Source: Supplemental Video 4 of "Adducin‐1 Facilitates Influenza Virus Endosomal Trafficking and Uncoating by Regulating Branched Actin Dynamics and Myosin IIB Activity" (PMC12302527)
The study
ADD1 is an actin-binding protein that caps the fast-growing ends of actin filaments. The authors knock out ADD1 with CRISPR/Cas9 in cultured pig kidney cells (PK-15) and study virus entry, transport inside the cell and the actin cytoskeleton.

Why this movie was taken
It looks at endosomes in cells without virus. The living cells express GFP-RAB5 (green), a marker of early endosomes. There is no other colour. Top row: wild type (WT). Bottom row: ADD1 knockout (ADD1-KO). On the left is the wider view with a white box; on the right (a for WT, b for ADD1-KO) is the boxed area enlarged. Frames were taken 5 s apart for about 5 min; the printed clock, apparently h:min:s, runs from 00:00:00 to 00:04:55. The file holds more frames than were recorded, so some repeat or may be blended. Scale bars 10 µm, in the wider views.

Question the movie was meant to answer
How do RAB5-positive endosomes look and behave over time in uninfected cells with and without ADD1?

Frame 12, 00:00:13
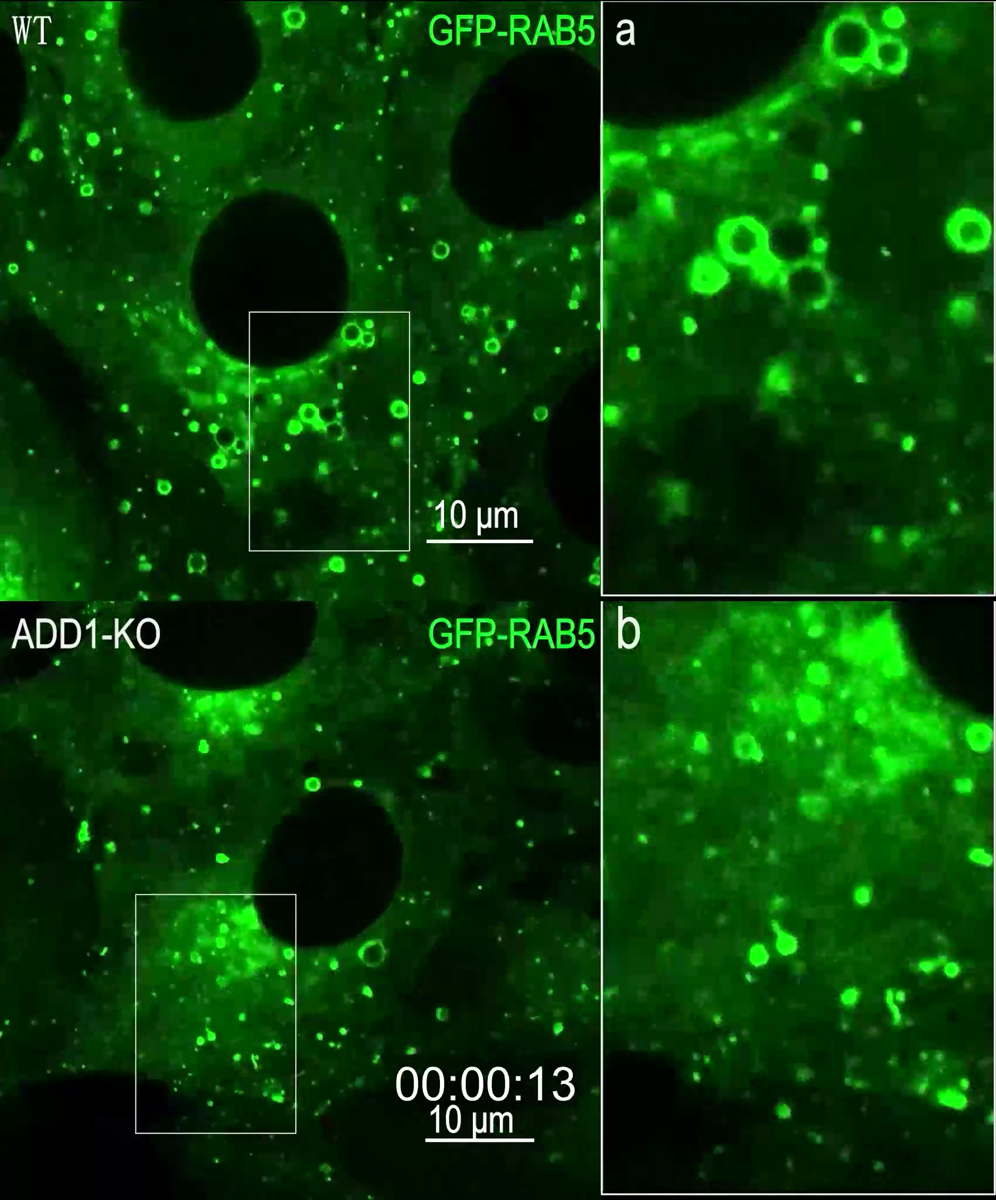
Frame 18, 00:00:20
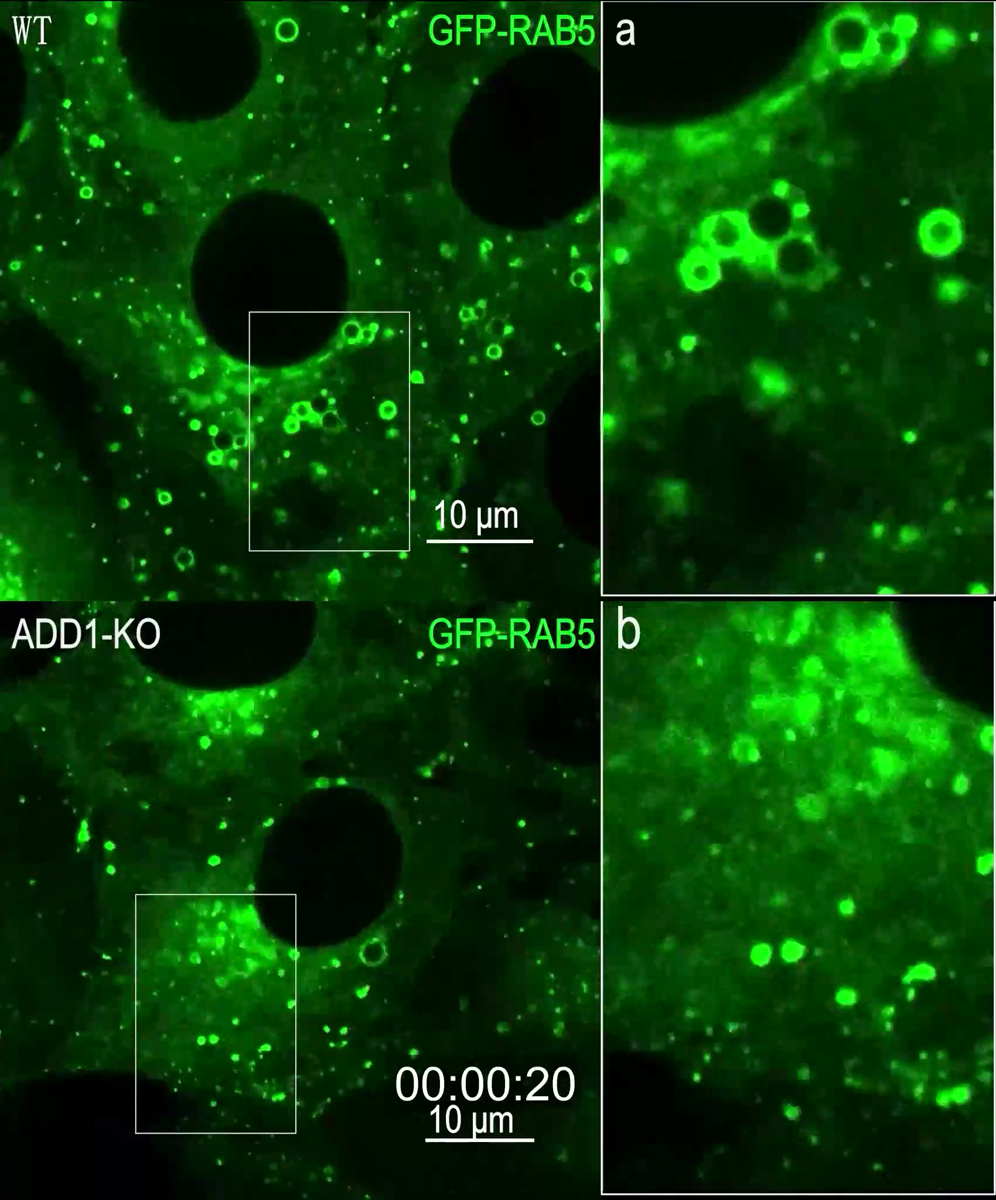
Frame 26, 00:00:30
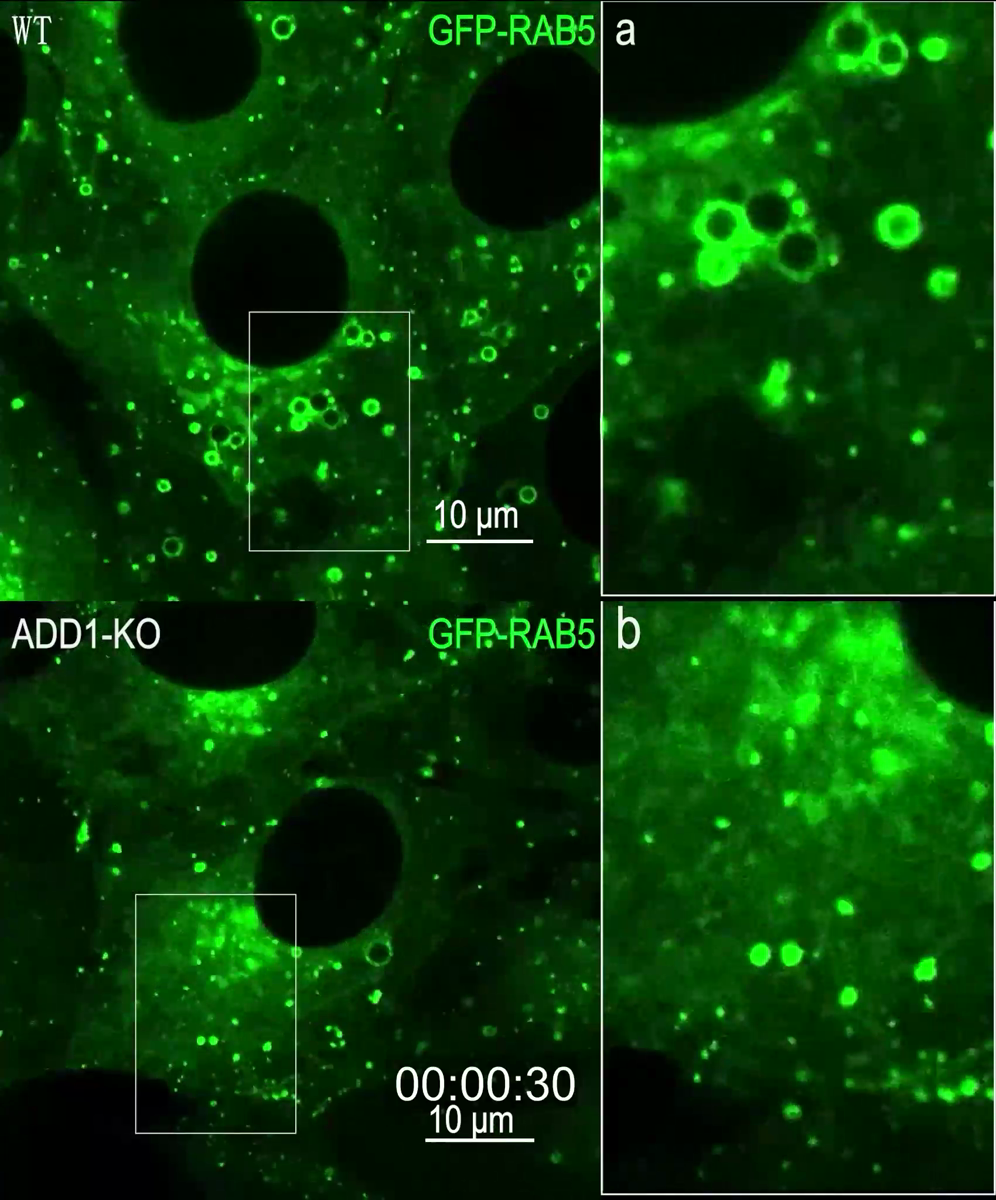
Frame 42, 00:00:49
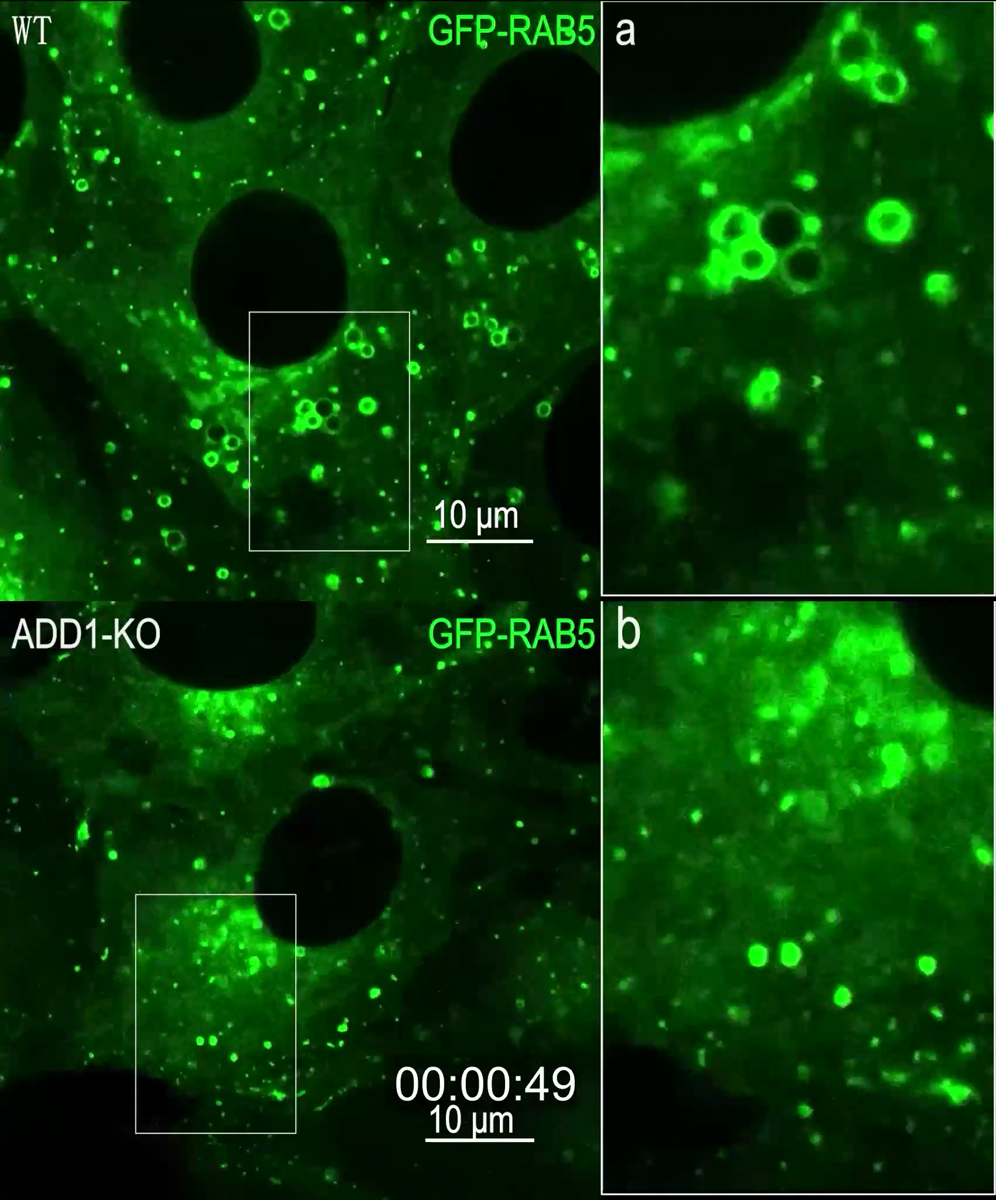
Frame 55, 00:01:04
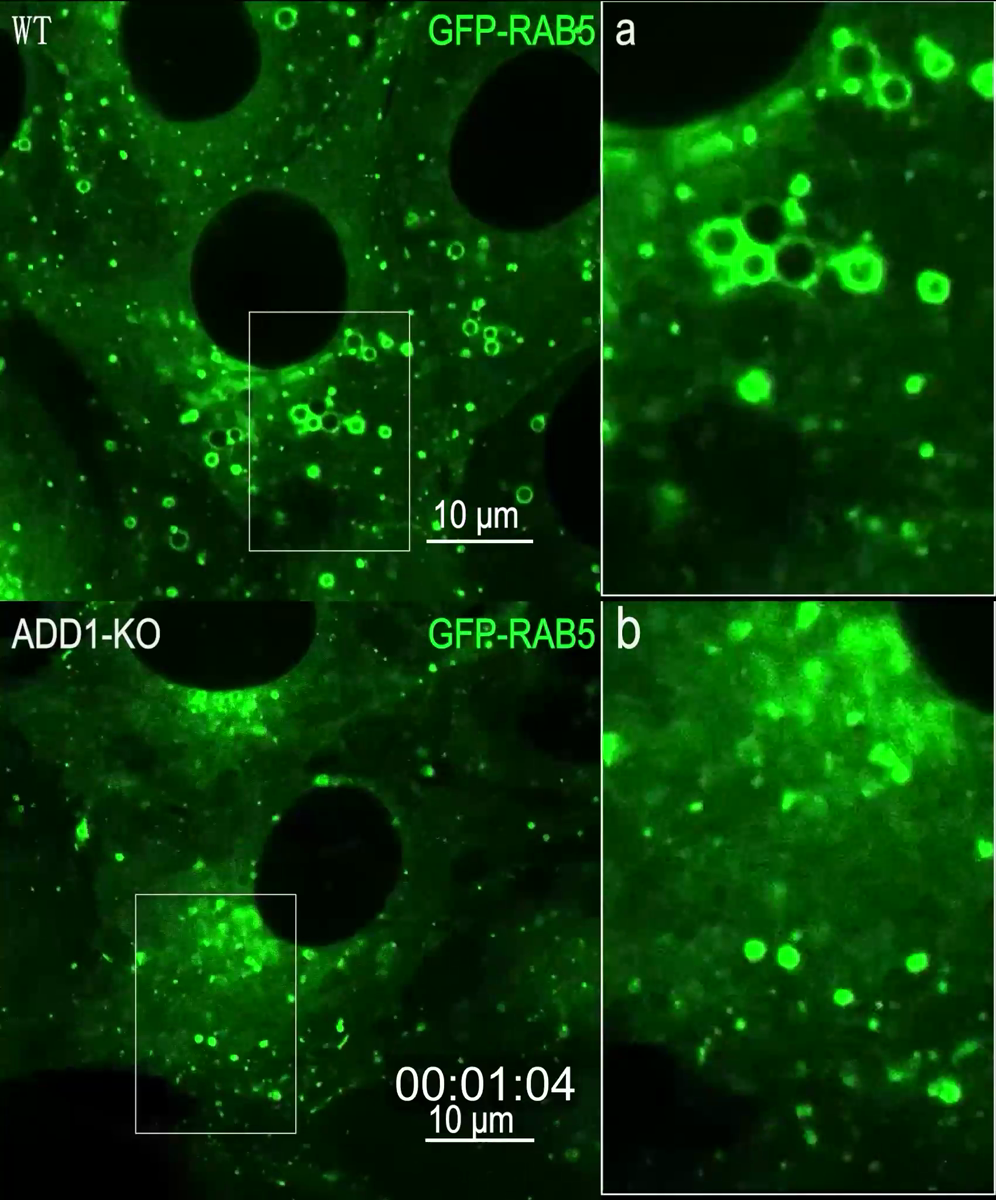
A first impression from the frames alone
One wild-type endosome seems to go from a compact irregular body to a wide-lumen ring within the movie. Seen: what looks like one isolated body is irregular or two-lobed at frames 15-43 and compact and round at frames 50-85. It has a small lumen at 96-99, is teardrop-shaped at 108-120 and is a ring by 127-148. It has RAB5 signal inside its outline at 162-176, is blurred and dim at 186-197, is a spotty ring at 198-204, carries a tail at 218-225 and is a smooth thin-walled ring with a wide lumen at 239-247. The notes treat these as separate small events. Inference: they may be one life history of lumen opening and coat thinning, fed by small bodies docking and being absorbed. Knockout endosomes, which mostly stay compact, could be stalled at its first stage. Limits: identity through the dim phase at 186-197 is not certain, and a slow focus change could also open a lumen.

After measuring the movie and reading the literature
Fusing endosome enlarges until its cavity becomes visible
One compartment in one normal cell goes from a bright blob to a hollow ring over five minutes, most likely because it grows a little by merging with smaller ones and drifts into better focus, although a change of focus alone could not be ruled out.

Two decisive tests cannot be run on this file: a z-stack for true diameter, and a content marker for fusion. The conclusions below are limited accordingly.

The reported body, one endosome in one wild-type cell, is real and was followed in 61 of 61 acquisitions. It starts blurred and two-lobed, is round by file frame 48, carries a bud around frames 109-121, dims at 187-195, returns as a patchy ring, holds a small attached body at 207-236 and ends as a clean ring. No comparable body came close enough in the dim phase to make a swap likely.

It does not open steadily. Centre-to-rim brightness shows faint lumens at frames 48, 97 and 142, closed appearances at 56-72 and 113, and lasting wide opening only after the dim phase. Neighbours stay sharp while it dims, so it probably moved in depth. Total signal is the same before and after, and a simulated shell shows that depth alone could produce the final change. This is the strongest evidence against growth as the cause of the final opening.

Growth is nonetheless favoured for the whole history, at about 60%. Three lobe, bud or tail episodes each end in a rounder body, and apparent radius rises from about 0.65 to 0.80 µm. Two other compact pairs become rings, one in this panel with its projected area doubling and one in Video S1 wild type. Against this, one docked ring lost its visible lumen.

Ring appearance depends on size. Leaving the reported body out, rings appear in 0 of 5 wild-type track fragments at 0.66-0.74 µm, 2 of 6 at 0.74-0.86 µm and 10 of 12 above that; none of 282 wild-type and 338 knockout observations below 0.66 µm is a ring. Size is not all: one dim knockout body is a ring in 6 of 6 observations at 0.66-0.74 µm, so saturation also hides lumens.

The proposed knockout stall is therefore unsupported. Nearly all knockout endosomes are too small to judge, and the one large body followed in this panel became a ring. That is too few to compare genotypes.

The paper already reports wild-type fusion and smaller, more numerous knockout endosomes; Fig 4i crops this cell without marking the body. The CapZ knockout study that I opened reports closely matching biology. What is left as new is a descriptive history of one endosome: an ordinary example, not a new process. Unsaturated fast z-stacks with a fluid-phase marker would decide between growth and depth.

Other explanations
(1) Focus or depth change alone, about 30%. For: non-monotonic lumen; body visibly leaves and re-enters focus f179-203 while neighbours stay sharp; equal total signal before and after; a simulated 0.65 µm shell goes from R 0.69, ratio 0.95 to R 0.81, ratio 0.21 by z shift alone. Against: lobe, bud and tail episodes ending rounder, and the two other events; none of this excludes it for the final opening. (2) Intrinsic lumen opening with RAB5 coat thinning, about 7%. For: thinner, less saturated final ring. Against: no steady trend before f187; wall thickness unmeasurable with half the pixels clipped. (3) Replacement by another endosome, about 3%. (4) KO endosomes stalled before lumen opening: not supported, not disproved. KO panel b has only 2-3 bodies above 0.66 µm; 1 goes from a filled look (f121) to a ring (f127-204), and a second, smaller KO body shows a lumen at f176-190 by eye (centre/rim 0.65-0.98 at R 0.53-0.57 µm, so weak). The other 338 of 349 KO observations lie below 0.66 µm, where 0 show rings in either genotype, so they cannot inform on lumen state.

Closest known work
Nearest opened: PMC8654373 (passages): CapZ capping protein knockout in HeLa gives smaller, more numerous RAB5 endosomes; time-lapse shows RAB5 vesicles fusing in control and moving slowly and randomly in knockout. Same: capping protein, fusion, size. Differs: different protein, no history of one endosome's lumen in the passages read. PMC12302527, the source (opened): fusion and size. Left as new: only the descriptive history of 1 body. Not opened, abstracts only: PMC514490 (RAB5 effector stimulates early endosome fusion and marks large vacuoles), PMC3673817 (altered EEA1 gives giant endosomes). Early endosome growth by RAB5-driven fusion is established knowledge.

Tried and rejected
Duplicate frames excluded. Global focus loss rejected. Identity swap unlikely. Automatic counting of compact-to-ring changes gave 0 in both panels but also missed visible cases, so it counts for nothing. The size test in a check was partly circular, since it included the reported body and counted observations; redone without it and by fragment: the size trend holds, but KO bodies at 0.66-0.74 µm contradict a size-only threshold. Radial tracking of cluster ring C and of the KO top ring was contaminated by neighbours and not used; a check replaces it for KO. Went against one-way maturation: 1 cluster ring loses its visible lumen at f220-248 with a body attached. Went against docking always opening a lumen: that same event. One KO body at R 0.62 µm shows no lumen in 4 of 4 observations, as expected at that size. Wall thickness not measurable because of saturation.

